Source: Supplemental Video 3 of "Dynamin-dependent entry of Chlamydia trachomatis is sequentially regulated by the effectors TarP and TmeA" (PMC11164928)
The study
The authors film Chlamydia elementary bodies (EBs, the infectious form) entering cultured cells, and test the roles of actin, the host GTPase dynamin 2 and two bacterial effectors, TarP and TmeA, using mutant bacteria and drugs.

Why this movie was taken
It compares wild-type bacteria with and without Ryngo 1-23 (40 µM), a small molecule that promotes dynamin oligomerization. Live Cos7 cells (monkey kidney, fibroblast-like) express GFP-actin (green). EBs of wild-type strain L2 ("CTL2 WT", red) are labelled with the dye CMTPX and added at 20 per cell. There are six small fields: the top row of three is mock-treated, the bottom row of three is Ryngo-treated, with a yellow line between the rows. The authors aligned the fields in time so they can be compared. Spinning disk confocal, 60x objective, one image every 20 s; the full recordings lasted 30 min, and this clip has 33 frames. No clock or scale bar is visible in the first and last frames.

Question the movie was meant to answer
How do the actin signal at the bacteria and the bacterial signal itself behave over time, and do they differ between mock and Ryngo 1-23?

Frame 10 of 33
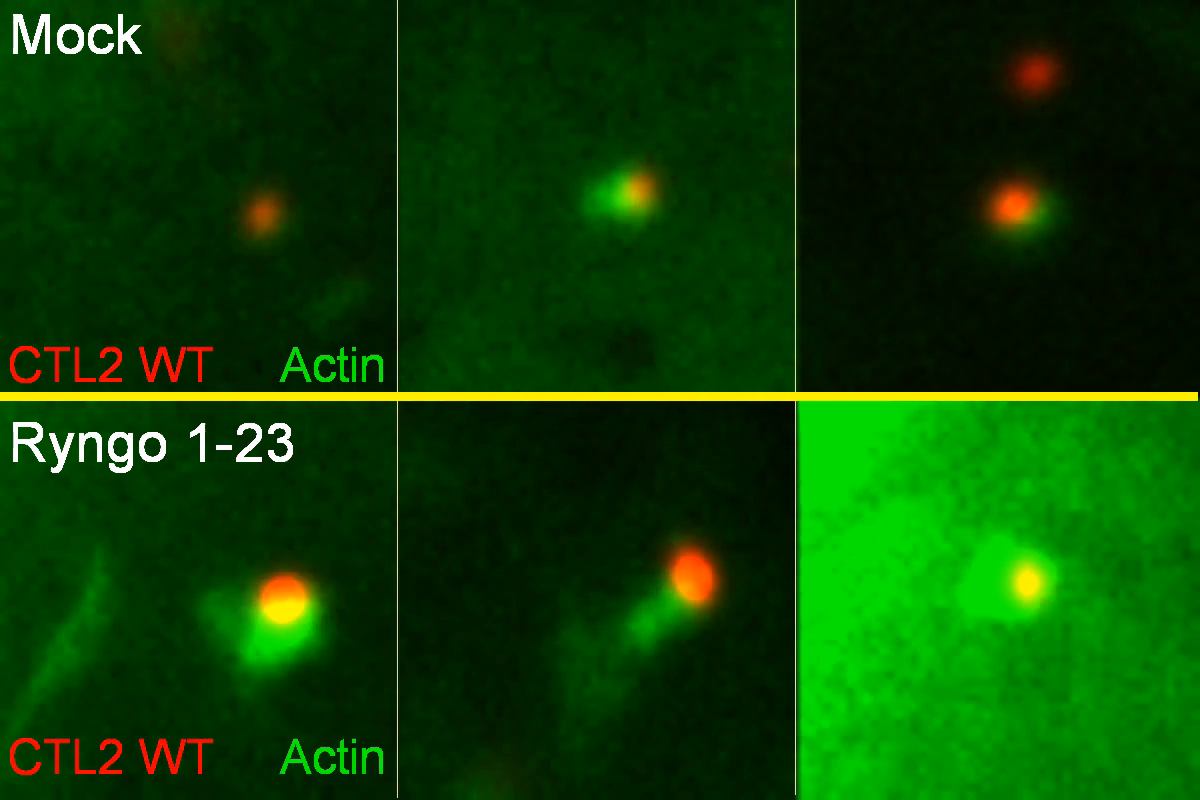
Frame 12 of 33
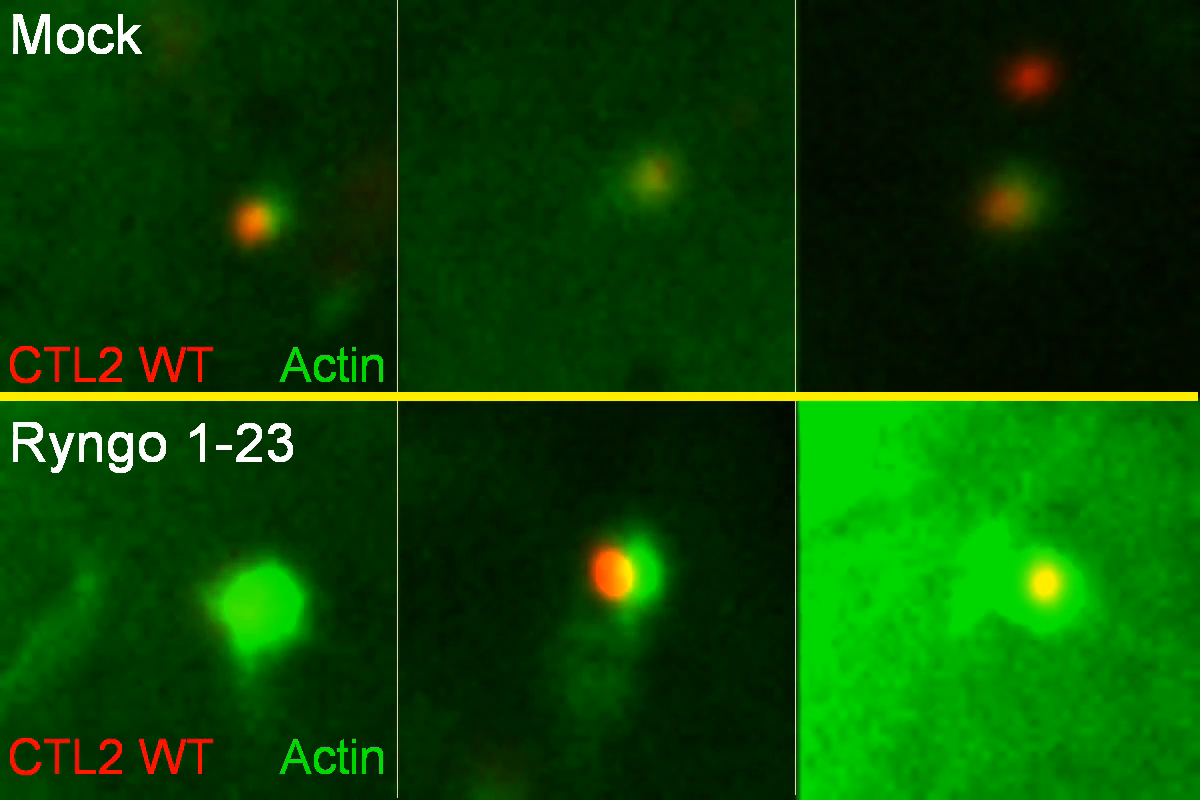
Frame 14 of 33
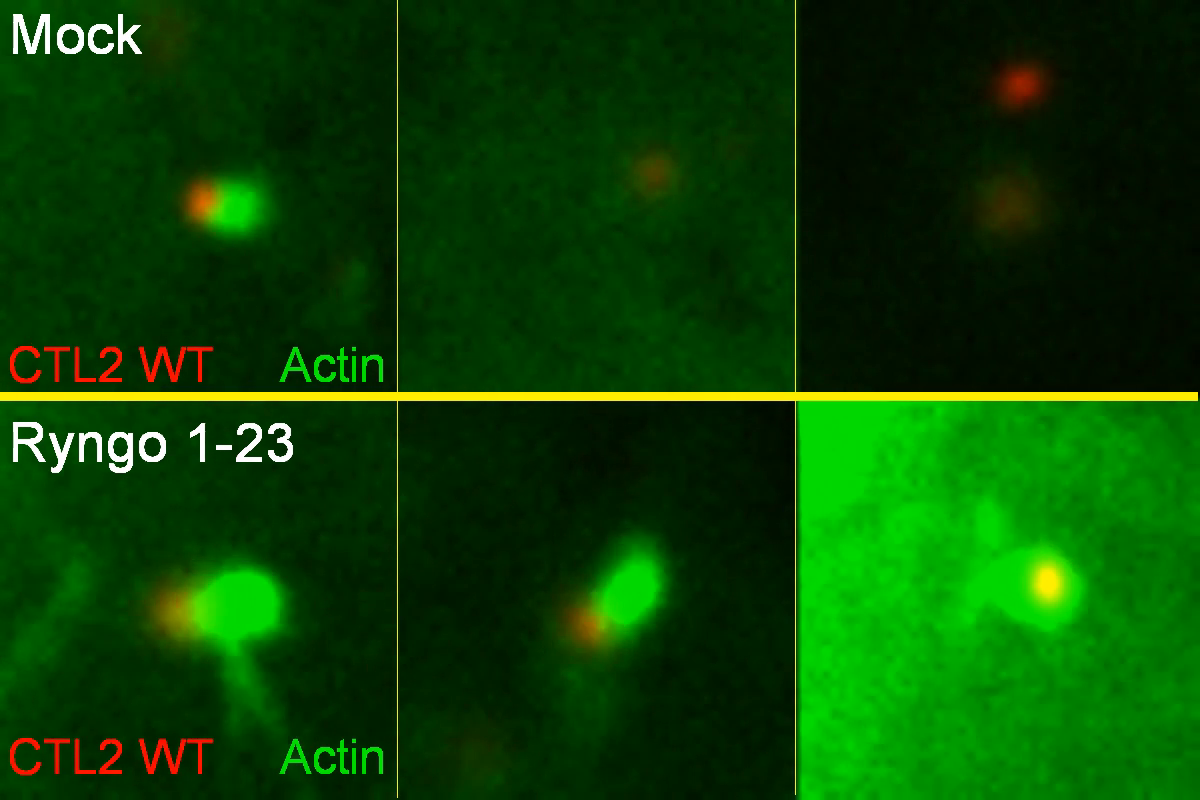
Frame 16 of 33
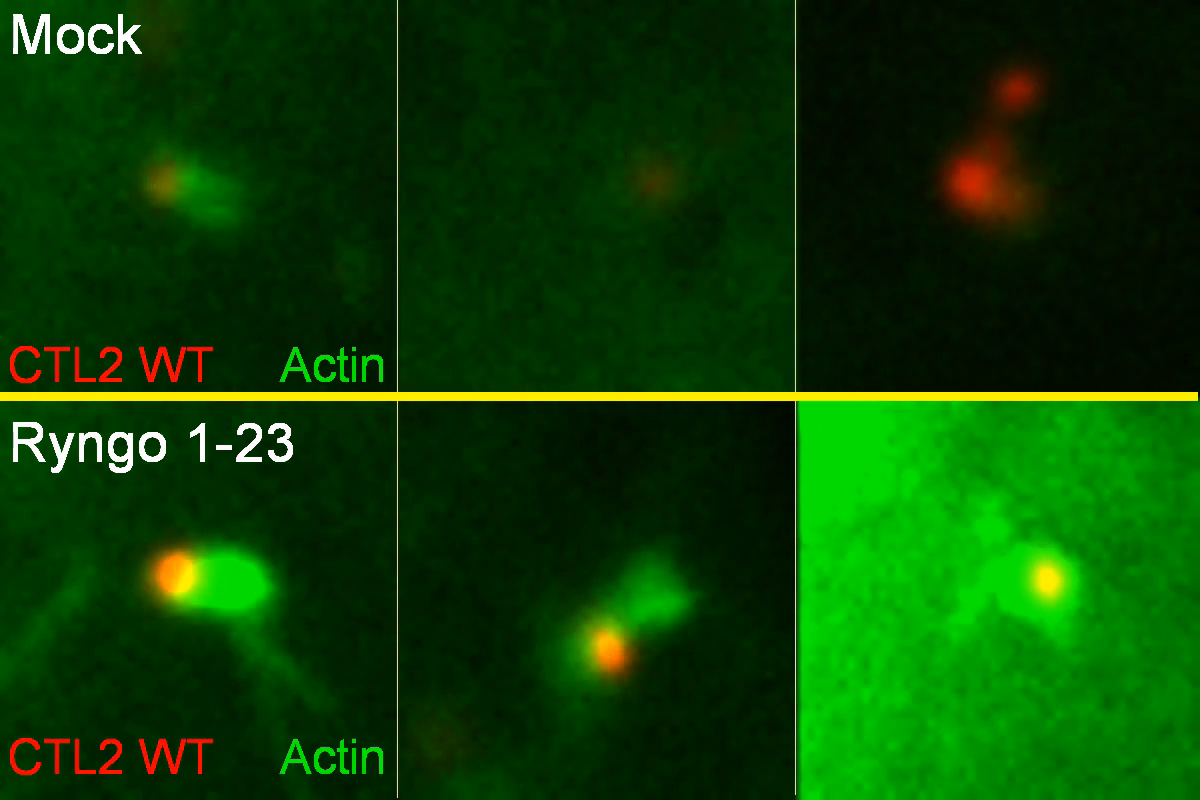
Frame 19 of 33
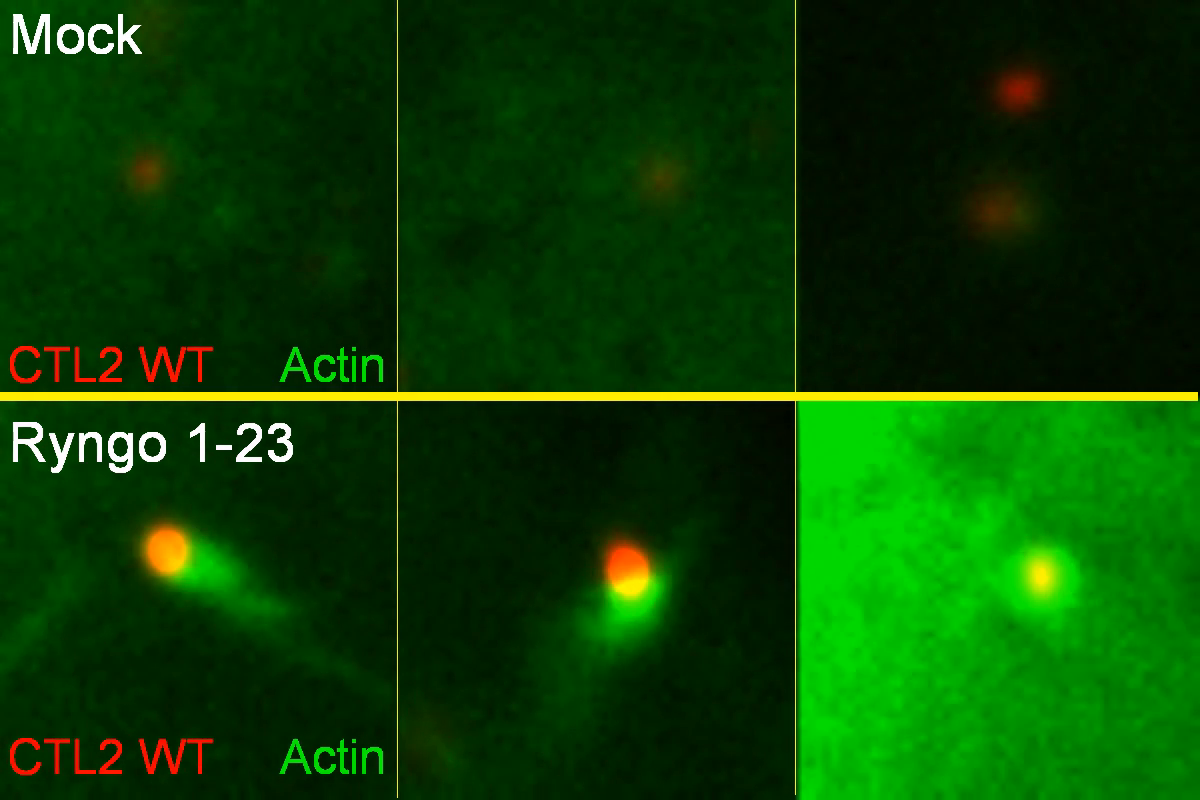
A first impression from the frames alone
CMTPX vanishes at peak actin and then returns, suggesting reversible engulfment or ejection. Seen: the first Ryngo EB is masked or lost under bright actin (frames 11-13), then reappears displaced beside the patch and becomes strong again by frames 15-17. The second fades at frames 14-15 and is bright again by frames 18-20. Mock EBs also dim as actin peaks and falls but do not recover. Inference: actin may first draw the EB inward or push it out of the focal plane, and without successful closure the EB pops back. Reversible cups would be a specific reason for long-lasting actin with the drug. Pure vertical movement on a protrusion, and focus drift, are alternatives.

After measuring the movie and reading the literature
Bacterium dims at peak actin, then returns
One of three drug-treated Chlamydia particles clearly loses about three quarters of its signal for about 80 seconds as host actin peaks, then returns bright on the other side of the actin clump; it may have been carried briefly out of focus, but whether it was ever enclosed was not tested.

What cannot be tested comes first: these are single-plane clips with no inside/outside label, so depth, direction and enclosure are unknown.

What is seen is real but rare. One of three Ryngo EBs dips clearly: integrated red falls to about 23% for roughly four frames (about 80 s) as actin peaks, then returns. A second dips to 34% and returns in two steps; it began dim and is a weaker case. The third only declines. None of three mock EBs regains its signal. Three against three supports no drug effect.

In the clear case actin stays bright and the EB ends up on the other side of it. A short trip over or under its own actin structure explains this simply, and I put it at about 60%. Several measurements limit that. Width is not decisive: the spot is wider in the dip than later at equal signal in one comparison (49 against 38 px), but its last frame is just as wide, and one mock EB stays wide after its loss. The second Ryngo EB barely widens, and it crosses its actin once with no dimming. Mock EB M1 also moves sideways.

Focus drift needs care. It does occur in Video 5, where two mock EBs in separate panels dim together and recover with little host signal. In the main movie a nearby fibre fades slowly without recovering and a second spot beside the second EB is steady, which makes drift unlikely, not impossible, for the first EB.

One other EB repeats the pattern: in the Wortmannin row of Video 5 an EB loses about half its red as Dyn2 saturates and regains it within a few frames, while two neighbours stay level. It was the only one kept of 8 hits in 216 tracks. The search missed the shallow Ryngo case, so absence elsewhere is weak evidence. The event is therefore not shown to be specific to Ryngo.

The source paper plots it. The Ryngo kymograph in Fig. 6e has a gap of about 1.5 min just after actin onset, a long bright phase and an end arrow at final loss; its timing fits the first EB. Fig. S1e shows an EB without inhibitor partly regaining signal around recruitment, so recovery as such is not unique to drugs. I found no discussion of either. Filopodia, cups and pedestal-like structures at EBs are known.

What is left as new is small: a measured case in which loss of red signal, the paper's sign of entry, was temporary. Z-stacks with an accessibility dye would decide whether the bacterium was enclosed.

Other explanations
1. Reversible engulfment, drawn in and given back (about 20%). For: timed to peak actin/Dyn2; both drugs slow WT uptake (Figs 4f, 6f). Against: no accessibility marker; Wortmannin did not lower invasion efficiency (Fig. 4c); R3 does not do it.
2. Upward ejection on a pedestal: part of the leading account, direction untestable.
3. Whole-field focus drift (about 8%). For: it does occur in these data: two mock EBs in separate panels of Video 5 dim together near native frame 52 with little host signal and recover (74 to 132; 62 to about 100). Against here: slow fibre decline without recovery, stable second spot in R2, stable neighbours in the Wortmannin row. R1 has no second EB, so drift is not fully excluded there. Different panels dipping at different times is not evidence, because the fields were time-aligned separately.
4. A second EB replacing the first (about 5%): spot is continuous in R1, but frames are 20 s apart.
5. Masking by green, bleaching or quenching (about 2%): separate red channel; recovery.
About 5% unassigned.

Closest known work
Nearest: PMC11164928 (source, opened): same data and the Fig. 6e gap; new here is only the measurement of the gap, its link to EB position relative to actin, and one similar Wortmannin EB.
PMC5955597 (opened by keyword): filopodia and phagocytic cups at EB entry sites, mainly fixed cells; no dim-and-return in passages read.
PMC12108077 (opened by keyword): TmeA-dependent pedestal-like structures by EM; asks for live imaging.
PMC12203932 (opened by keyword): reversible step is adhesion, not engulfment.
PMC5557606 (not opened, abstract opening only): EHEC moving on actin pedestals.

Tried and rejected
Green masking (separate channel). Repeated frames in the main movie (none). Dip search hits rejected after viewing: Video 4 M2 two touching EBs and E3 a flickering or mobile spot; Video 5 mock, two concurrent dips (drift) and one spot beside a bright clump; Video 7, one shifting pair at the panel edge and one faint spot on a fibre. My earlier statements that the R1 dip was broader than all of its later fade, and that unsynchronised panels argue against drift, were wrong and are withdrawn. M3 frame 16 is a second EB. Held or interpolated frames in Videos 4, 5 and 7 were thinned to about one in three.

